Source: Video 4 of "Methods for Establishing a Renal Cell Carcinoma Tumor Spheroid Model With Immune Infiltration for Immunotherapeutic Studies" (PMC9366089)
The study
The authors build spheroids from kidney cancer cells, add human blood immune cells (PBMCs), and test PD-1-blocking antibodies (nivolumab, pembrolizumab) in a live-imaging assay.

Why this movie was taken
It is one of a set covering each assay condition (spheroid alone, with non-activated PBMCs, or with IL-15-activated PBMCs; each untreated or with one antibody). The file has no descriptive caption, so its condition is unsure; the first frame, with no dense layer of small cells, and the file order suggest a spheroid without PBMCs, possibly with an antibody. One spheroid, seeded from 10,000 RCC7 cells two days earlier, sits in a round-bottom cell-repellent well. Single panel: brightfield (grey) with propidium iodide fluorescence (red, marks dead cells) superimposed; red background was corrected using spheroids cultured without PBMCs. Incucyte S2, 4x, about one image every 2 h; printed clock from 0d 0h to 5d 14h. No scale bar. The dark round spots around the spheroid are not identified.

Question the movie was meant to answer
How do the spheroid's size, outline and integrity, and the red signal, behave over the recording?

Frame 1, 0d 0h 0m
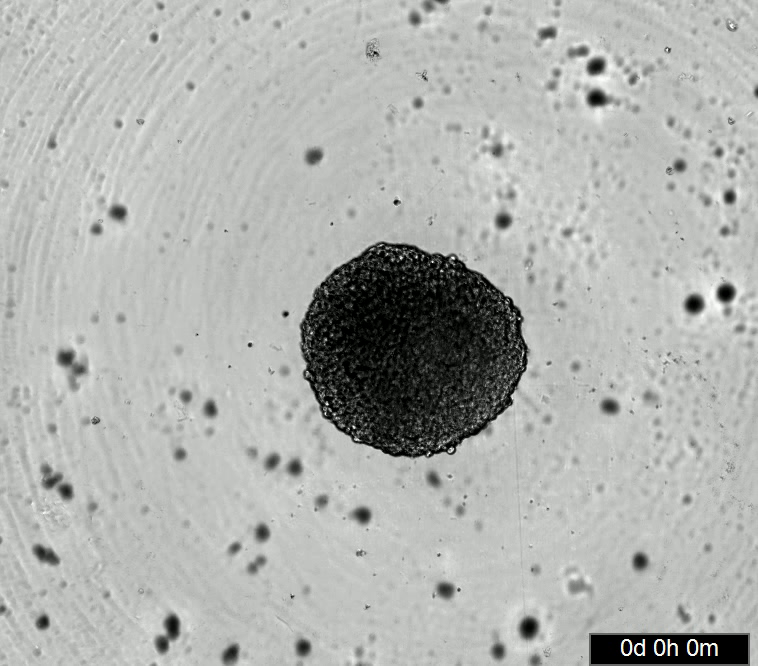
The RCC7 kidney cancer cells have gathered into one multicellular spheroid, because the cell-repellent, round-bottomed well gives them nothing to grip but each other. In spheroids generally, cell-cell adhesion and actomyosin tension compact the mass; rim cells are best supplied and proliferate most, while deeper cells can run short of oxygen and nutrients and may die. Propidium iodide is excluded by intact membranes and fluoresces on binding nucleic acids, so it reports cells whose membranes have failed. In the wider study, PBMCs and PD-1-blocking antibodies test whether lymphocytes can kill such a tumour. No layer of small immune cells surrounds this one, so it is probably a PBMC-free control; an antibody, if present, would then have few or no T cells to release.

Two days after seeding, the cells already form a compact, nearly round body with a continuous border. Individual rounded cells bulge from the rim, a few only loosely held, so the surface is cohesive but not fully smoothed. The centre transmits little light, as expected of thick, densely packed tissue; that darkness alone does not show necrosis. No propidium iodide signal is evident, so there is little detectable membrane failure, although dye penetration and light scatter could hide deep dead cells.

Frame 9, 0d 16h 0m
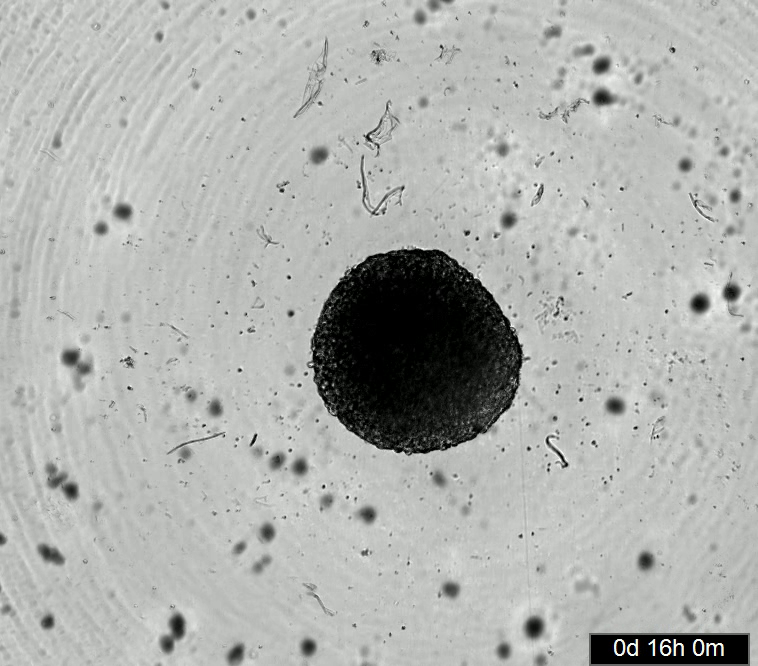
The RCC7 spheroid is still compacting: over 16 h its projected area falls by about a tenth, gradually, while it stays in one piece. The rim cells that bulged outward become fewer and sit flatter, leaving a smoother border, as expected if cells strengthen their mutual adhesions and actomyosin tension pulls the surface inward. The centre transmits progressively less light, which fits cells packing more tightly and the mass rounding up in depth. Cell loss could also reduce the area, but the cells show no propidium iodide signal and the border does not break up, so compaction is the likelier main cause. Division at the rim may be continuing, but any added volume is hidden by the tightening.

Small particles and fibres collect across the well, many far from the spheroid. The fibres are probably settling debris; some particles could be shed cell fragments, but no dense lymphocyte layer forms, still consistent with a PBMC-free control.

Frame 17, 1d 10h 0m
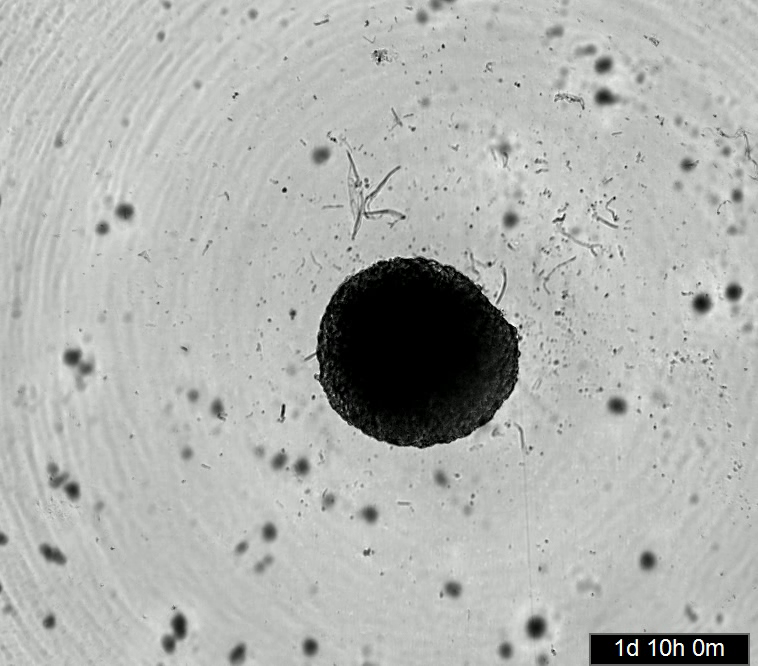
The RCC7 spheroid continues to tighten at roughly its earlier pace, losing about another tenth of its projected area in 18 h while staying in one piece. Shrinkage now exceeds any volume that division adds to the silhouette. The centre darkens further and the opaque zone spreads outward, leaving a thinner translucent rim, as expected if cells pack more closely or the body gains depth. Propidium iodide remains undetectable, so compaction still explains this better than widespread cell death, although gradual loss of cells or cell volume cannot be excluded.

The contraction is not even: the flank facing the loose fibres, already slightly flat, becomes straighter and ends in a blunt shoulder, making the spheroid less circular. Its cells remain joined there, so this is probably uneven cortical tension or packing, or a slight turn of the body, rather than break-up. Fibres drift inward and some reach the rim, probably sliding passively down the curved well; they do not visibly disrupt the cells.

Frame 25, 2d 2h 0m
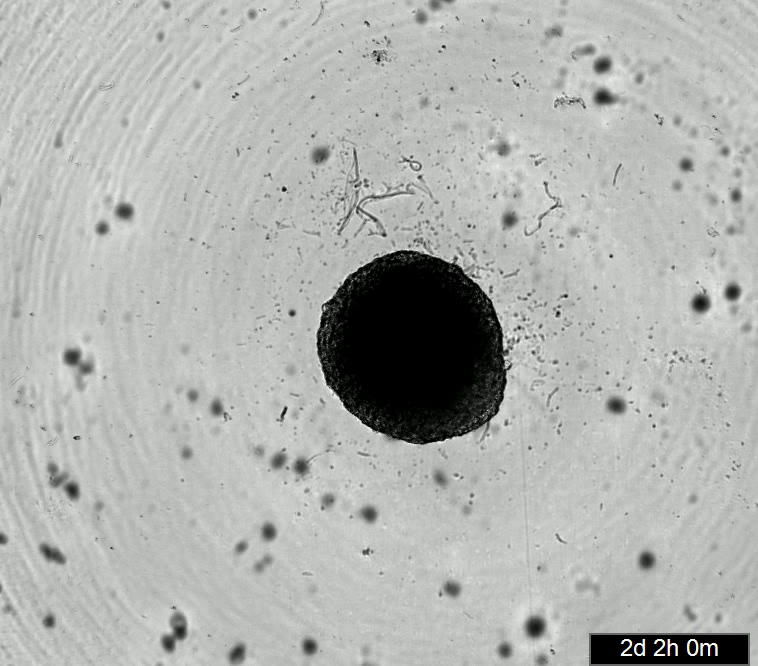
The RCC7 spheroid keeps compacting, but more slowly: its projected area falls by only about 5% in 16 h. This suggests that cell packing is nearing a limit, or that growth now offsets more of the contraction. Some of the small loss could also come from tilting, because the spheroid is moving as one body. Its flat flank and blunt shoulder swing one way, return, then turn the other way within the last 2 h.

The shoulder is therefore a lasting asymmetry carried by the spheroid, which supports the turning proposed earlier as part of the shape change. Such reversals suggest passive rocking in the well, perhaps from fluid movement, more than coordinated cell migration.

The rim cells stay joined and show no propidium iodide signal, so the tighter outline still does not indicate widespread killing. Small particles accumulate beside one flank, probably drifting debris with perhaps some shed cell fragments; they form no lymphocyte-like layer.

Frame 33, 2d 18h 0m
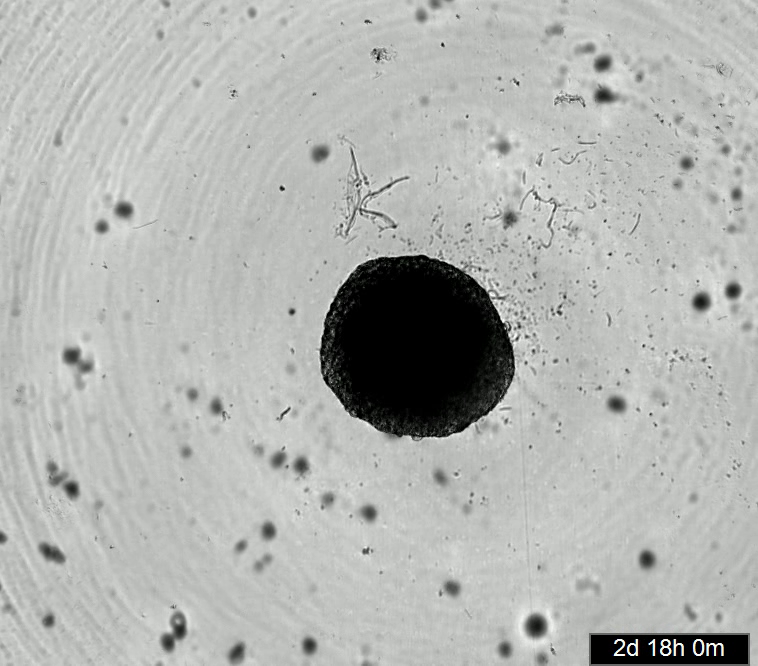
The RCC7 spheroid has nearly stopped compacting: its projected area falls by only about 2% in 16 h. Cell packing has probably approached the limit that adhesion and cortical tension can reach, or division now roughly balances further tightening and any cell loss; the silhouette cannot separate these.

The spheroid keeps its blunt shoulder while reorienting. The shoulder swings by about 30° by 2d 6h, returns by about 2d 12h, then swings some 25° the other way, toward the particle-rich flank, by 2d 14h and stays there. The outline keeps its shape through each swing, so the cells remain coupled; the cause is probably passive turning. The lighter side of the rim does not travel with the shoulder, so uneven light through the curved well explains it better than thinner tissue.

Single small rounded bodies protrude from the rim at times without spreading erosion. They may be loosened or shed cells, or adhering debris. A looped fibre also drifts near the rim, but the cells beneath stay joined. Propidium iodide remains undetectable, so the levelling shows no sign of widespread membrane failure, although deep death could be hidden.

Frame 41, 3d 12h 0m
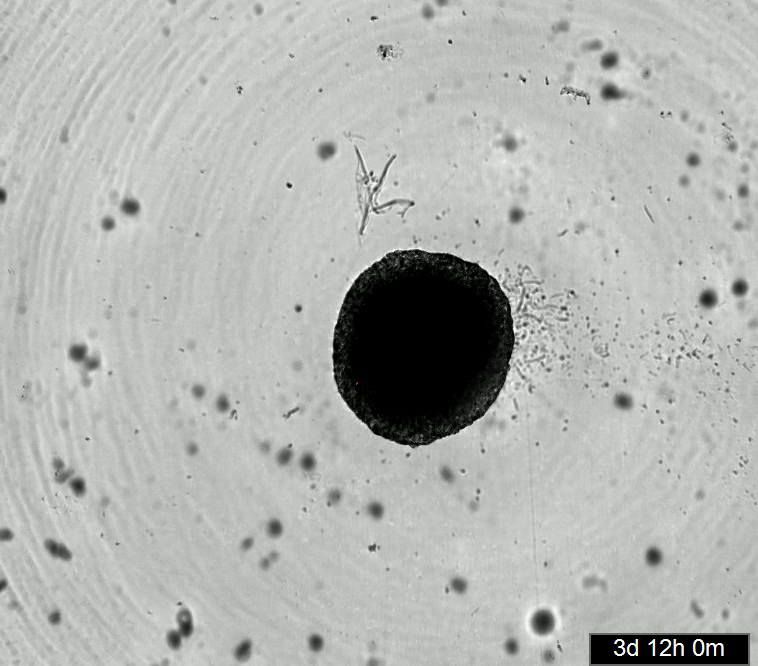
The RCC7 spheroid has stopped shrinking: its projected area changes by less than 1% net over 18 h, so further packing, division and cell loss now roughly cancel, or all have slowed. The outline does change, because the spheroid turns by about 100° between 2d 20h and 3d 6h, in steps with a pause around 3d 2h, then largely holds. It keeps its shape and area as it turns, which fits a rigid, cohesive body turning passively.

The first propidium iodide specks appear: a few over the core at 3d 10h, then one near the rim at 3d 12h. They may mark isolated cells or fragments with failed membranes, but they are tiny, do not recur in the same places, and the first come from a defocused image, so residual background is equally possible. Because the background was set on PBMC-free spheroids, a low level of death in such a spheroid could also have been subtracted. The specks do not show a spreading dead core or rim killing.

Rounded bodies briefly stud the rim, but the border stays intact. Fibres and particles gather beside one flank and keep that side of the well while the spheroid turns, so most are not attached to its cells.

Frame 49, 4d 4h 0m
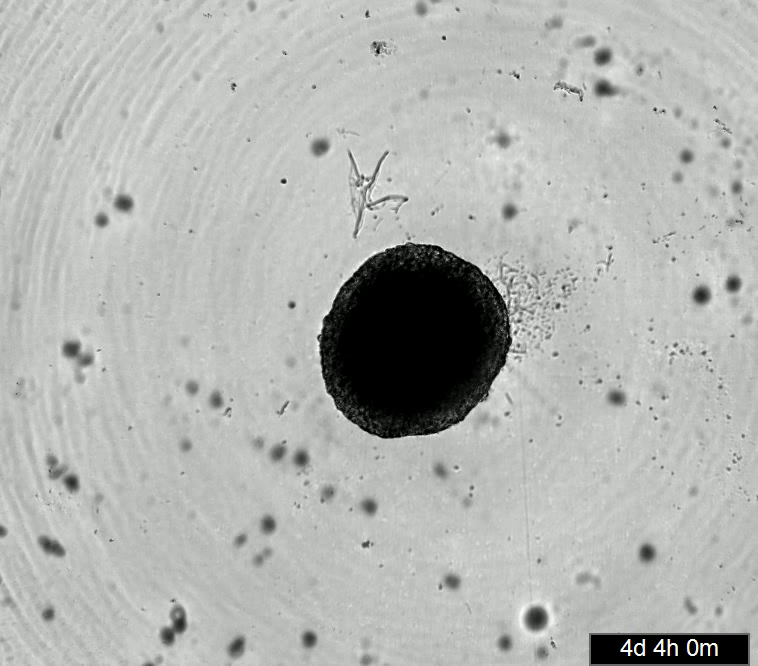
The RCC7 spheroid begins to enlarge very slowly: over 16 h its projected area creeps up by about 2%, with the latest values the highest. The gain is spread around much of the outline, so division may now slightly outpace packing and cell loss, although so small a change could include relaxed packing. The spheroid also rocks, turning slightly by 3d 14h, returning by 3d 18h, and turning by about 20° by 4d 2h. It keeps its shape as it turns, so its cells remain mechanically coupled, and passive turning is still the simplest explanation.

Propidium iodide specks become slightly more numerous at 3d 14h, then fade, with none evident by 4d 4h. One lies in a similar part of the spheroid at 3d 14h and 3d 18h, so it may be an isolated dead cell, but residual background remains possible. Rounded bodies appear briefly along the rim, perhaps loosened cells, without opening gaps. The tumour mass thus shows no progressive membrane failure or erosion.

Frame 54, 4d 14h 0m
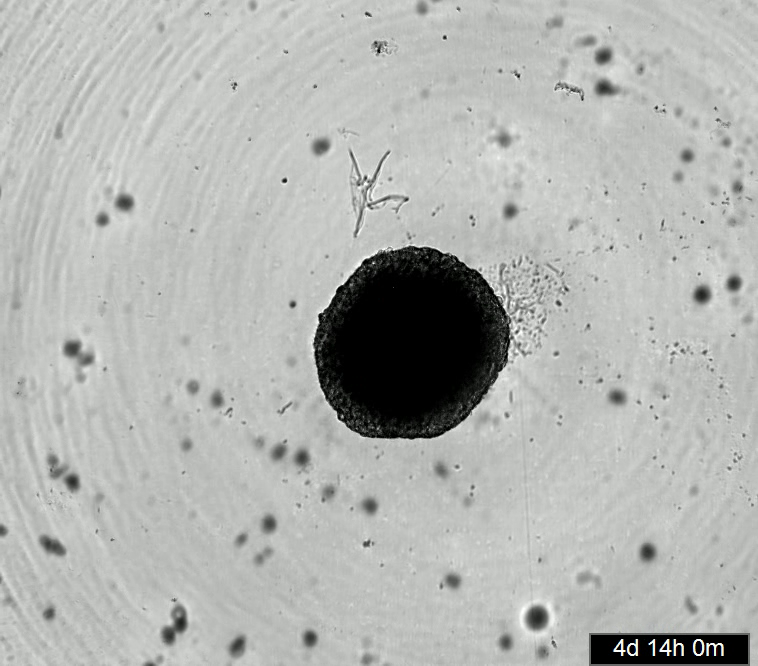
The RCC7 spheroid goes on enlarging while its surface becomes slightly less smooth. Over 10 h its projected area rises by another 2%, a little at nearly every image and faster than before, while the outline turns only by about 10° either way and keeps a flattened lower edge. Division outpacing cell loss would explain such a gradual gain; loosening adhesions could contribute. From about 4d 10h the rim looks more scalloped, with rounded cells bulging from it, a few standing out at 4d 12h, and the translucent band is slightly wider. Rim cells may be rounding for division, relaxing their adhesions or beginning to shed; focus could also contribute. Since the border has no gaps, overall cohesion persists.

A propidium iodide speck is clearest over the core at 4d 8h. From 4d 10h a faint one stays in roughly the same upper part of the spheroid and has almost faded by 4d 14h. This recurrence makes an isolated dead cell or fragment more plausible than background alone, but it does not spread. Roughening without accompanying propidium iodide signal at the rim therefore does not indicate surface killing.

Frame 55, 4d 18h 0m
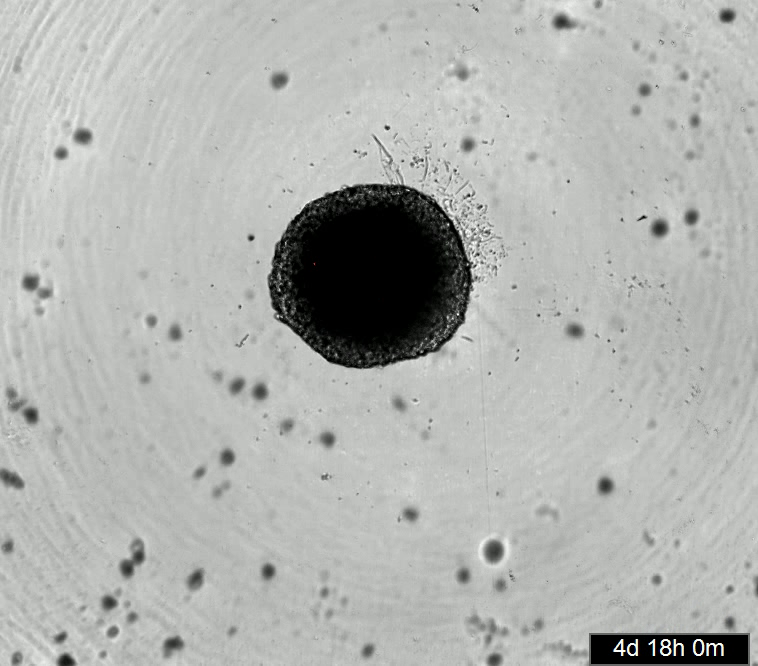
The RCC7 spheroid remains cohesive and turns as one piece: by 4d 18h its outline has rotated by about 40° with its shape, its long and short axes and, within about 0.5%, its area unchanged. The flattened lower edge of 4d 14h has therefore become a lower side flank; the cells have not rearranged. The whole field shifts with the spheroid, so its displacement is not migration. The large branched fibre that stood apart now lies against the spheroid, partly hidden by it. A field shift, a turn and moved debris within one gap between images suggest that the plate was disturbed, perhaps by handling, which supports passive turning.

The translucent rim looks abruptly wider and grainier. Because this step coincides with the shift while the area does not change, altered lighting or focus at the new position is likelier than sudden loosening of the outer cells. The border stays closed, so the scalloping has not progressed to shedding.

One propidium iodide speck lies on a different side of the core. The turn would have carried the earlier speck the other way, so this is probably a different cell or fragment, or background; membrane failure is not spreading. Particles stay gathered against the upper flank without eroding it.

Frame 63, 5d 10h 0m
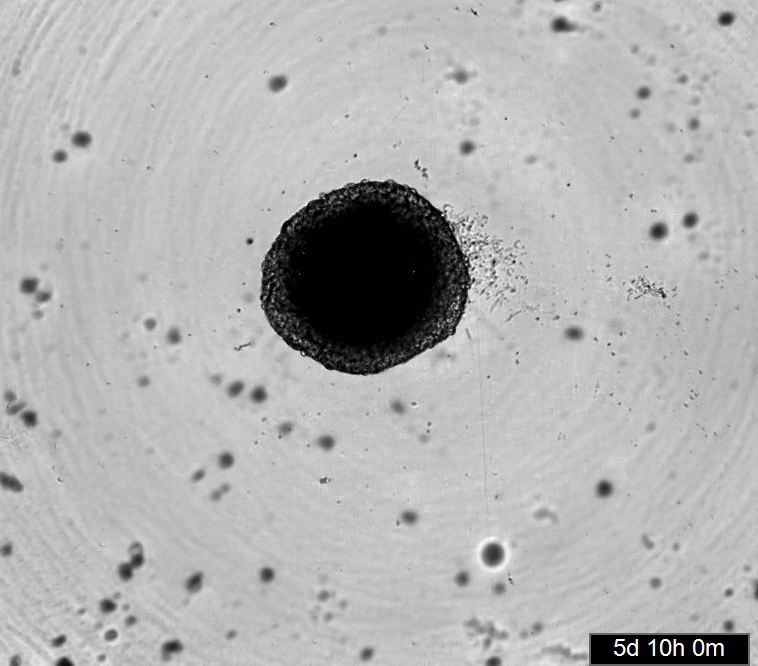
The RCC7 spheroid now enlarges more clearly: its projected area rises by about 5% over 16 h, steadily rather than in one jump. Every part of the outline moves outward by a similar 2-3% while its shape persists through small turns. Rolling to show a broader face would not expand all sides alike, so division outpacing cell loss is probably the main cause, with relaxed packing a possible addition. RCC7 cells in flat culture proliferate by about 1.5% per hour (PMC13031655), ample for this gain even if growth in the spheroid is slower. The translucent rim stays wide and grainy. By 5d 8h, rounded cells stud much of the border, and many remain at 5d 10h. They may be rounding for division or loosening their adhesions, but they open no gaps, so cohesion holds.

Propidium iodide specks become more frequent, brightest at 5d 0h and 5d 4h and most numerous at 5d 8h. They lie mainly over the core, and their brightness fluctuates. From 5d 0h to 5d 8h at least two recur and shift with the turning spheroid, so they are probably dead cells or fragments held in the mass rather than random background. Nothing indicates a spreading dead zone or concentrated rim killing.

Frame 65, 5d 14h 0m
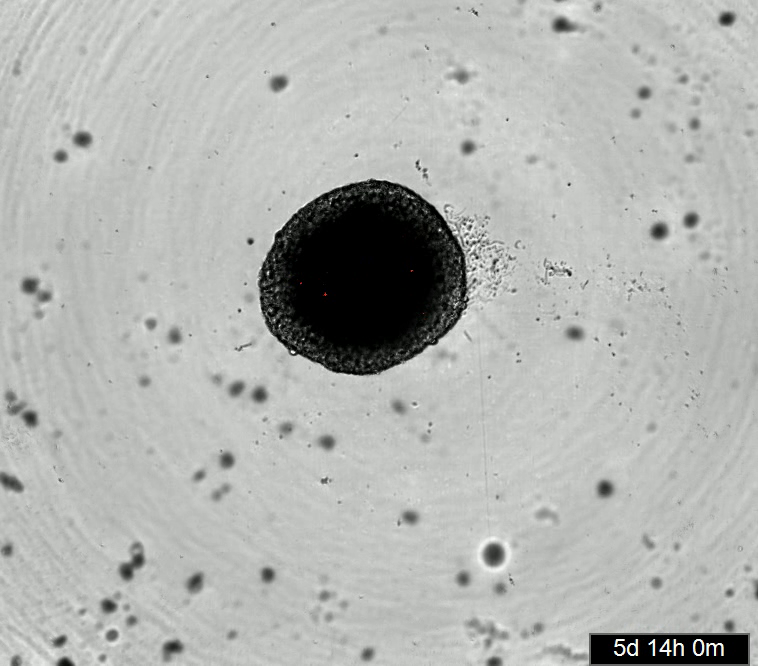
The RCC7 spheroid ends the recording cohesive and no longer measurably enlarging: its projected area changes by less than 0.5% over 4 h, so the earlier rise seems to have levelled off, though three images are too few to be sure. Most bulging rim cells disappear from view by 5d 12h, leaving a smoother border with only a few protruding bodies at 5d 14h. Such quick reversal suggests transient rounding or a change of focus rather than progressive shedding.

Propidium iodide specks rise to about ten over the core at 5d 12h, then fall to a few. Several recur in nearly the same places: two on one side shift slightly down together, as the small turn of the spheroid would carry them, while one opposite stays put. This makes a few dead cells or fragments held in the mass more likely than random background, although fluctuating brightness, probably from focus or background correction, prevents a death count.

A small separate fibre clump drifts closer without visible damage. Overall, the tumour mass compacted, briefly levelled, then slowly expanded, with no sign of widespread killing or disintegration, consistent with the presumed absence of PBMCs.

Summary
RCC7 kidney cancer cells in a cell-repellent well can grip only one another; adhesion and actomyosin tension probably pull them into a compact tissue, as cortical tension does in other cell clusters (PMC11078555), while division adds cells. From 0d 0h to 2d 2h the spheroid compacts: its projected area falls by about a quarter, rim bulges flatten and the core becomes opaque. Shrinkage then slows and the area is smallest from about 2d 20h to 3d 6h, when packing, division and cell loss are roughly balanced. It then enlarges slowly and with growing pace, by about 12% in all by 5d 12h, on all sides alike. Division outpacing loss is the likeliest cause, with looser packing possible. The body rocks and turns as one piece, showing that its cells stay mechanically coupled. Propidium iodide specks, first seen at 3d 10h, become more frequent late but stay sparse; some travel with the turning mass, suggesting a few dead cells or fragments.

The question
The movie answers the question clearly for size and outline, and partly for death. The spheroid shrinks by roughly a quarter (0d 0h to 2d 2h), levels off (2d 20h to 3d 6h), then re-expands, ending about a sixth smaller than at the start (5d 14h). Its border roughens briefly at 4d 10h-4d 14h and 5d 8h-5d 10h but never breaks up. Propidium iodide is undetectable at 2d 2h, a speck at 3d 12h and 4d 18h, and a few specks at 5d 14h after about ten at 5d 12h. Two other wells of the set without a visible PBMC layer show similarly sparse specks, whereas in a PBMC-containing well (Video 5) the signal comes to cover much of the spheroid. Widespread death at the surface is therefore unlikely. Deep or low-level death remains uncertain, because dye and light penetrate poorly and the red background was set on PBMC-free spheroids. One spheroid of unsure condition cannot show an antibody effect.

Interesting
1. After compacting, the spheroid grows again. Two other spheroids without visible PBMCs also re-expand, by about 4% and 11%, so this may be ordinary RCC7 growth once packing is complete. I am fairly sure of the growth, less of its cause. The translucent rim widens slightly with it, but its sudden step at 4d 18h coincides with a field shift and is probably optical. Sections stained for Ki-67, cleaved caspase-3, E- and N-cadherin and hypoxia, with three-dimensional volume measurements, would separate division from loosening.

2. The spheroid keeps its blunt shoulder while turning back and forth by tens of degrees, and by about 100° between 2d 20h and 3d 6h, so the asymmetry belongs to the tissue. It may reflect uneven aggregation or tension. A 40° turn at 4d 18h came with a shift of the whole field and of debris, which favours a passive cause. Sparse labelled cells, stationary imaging and a myosin inhibitor would distinguish this from active movement.

3. Short fibres and particles collect beside one flank by 3d 12h and persist, without following the spheroid as it turns. Similar material gathers in the two comparison wells. It may be drifting debris, shed cell fragments or, less likely, microbial contamination; I am unsure. Cell-free wells, membrane and DNA stains, and culture of the medium would tell.

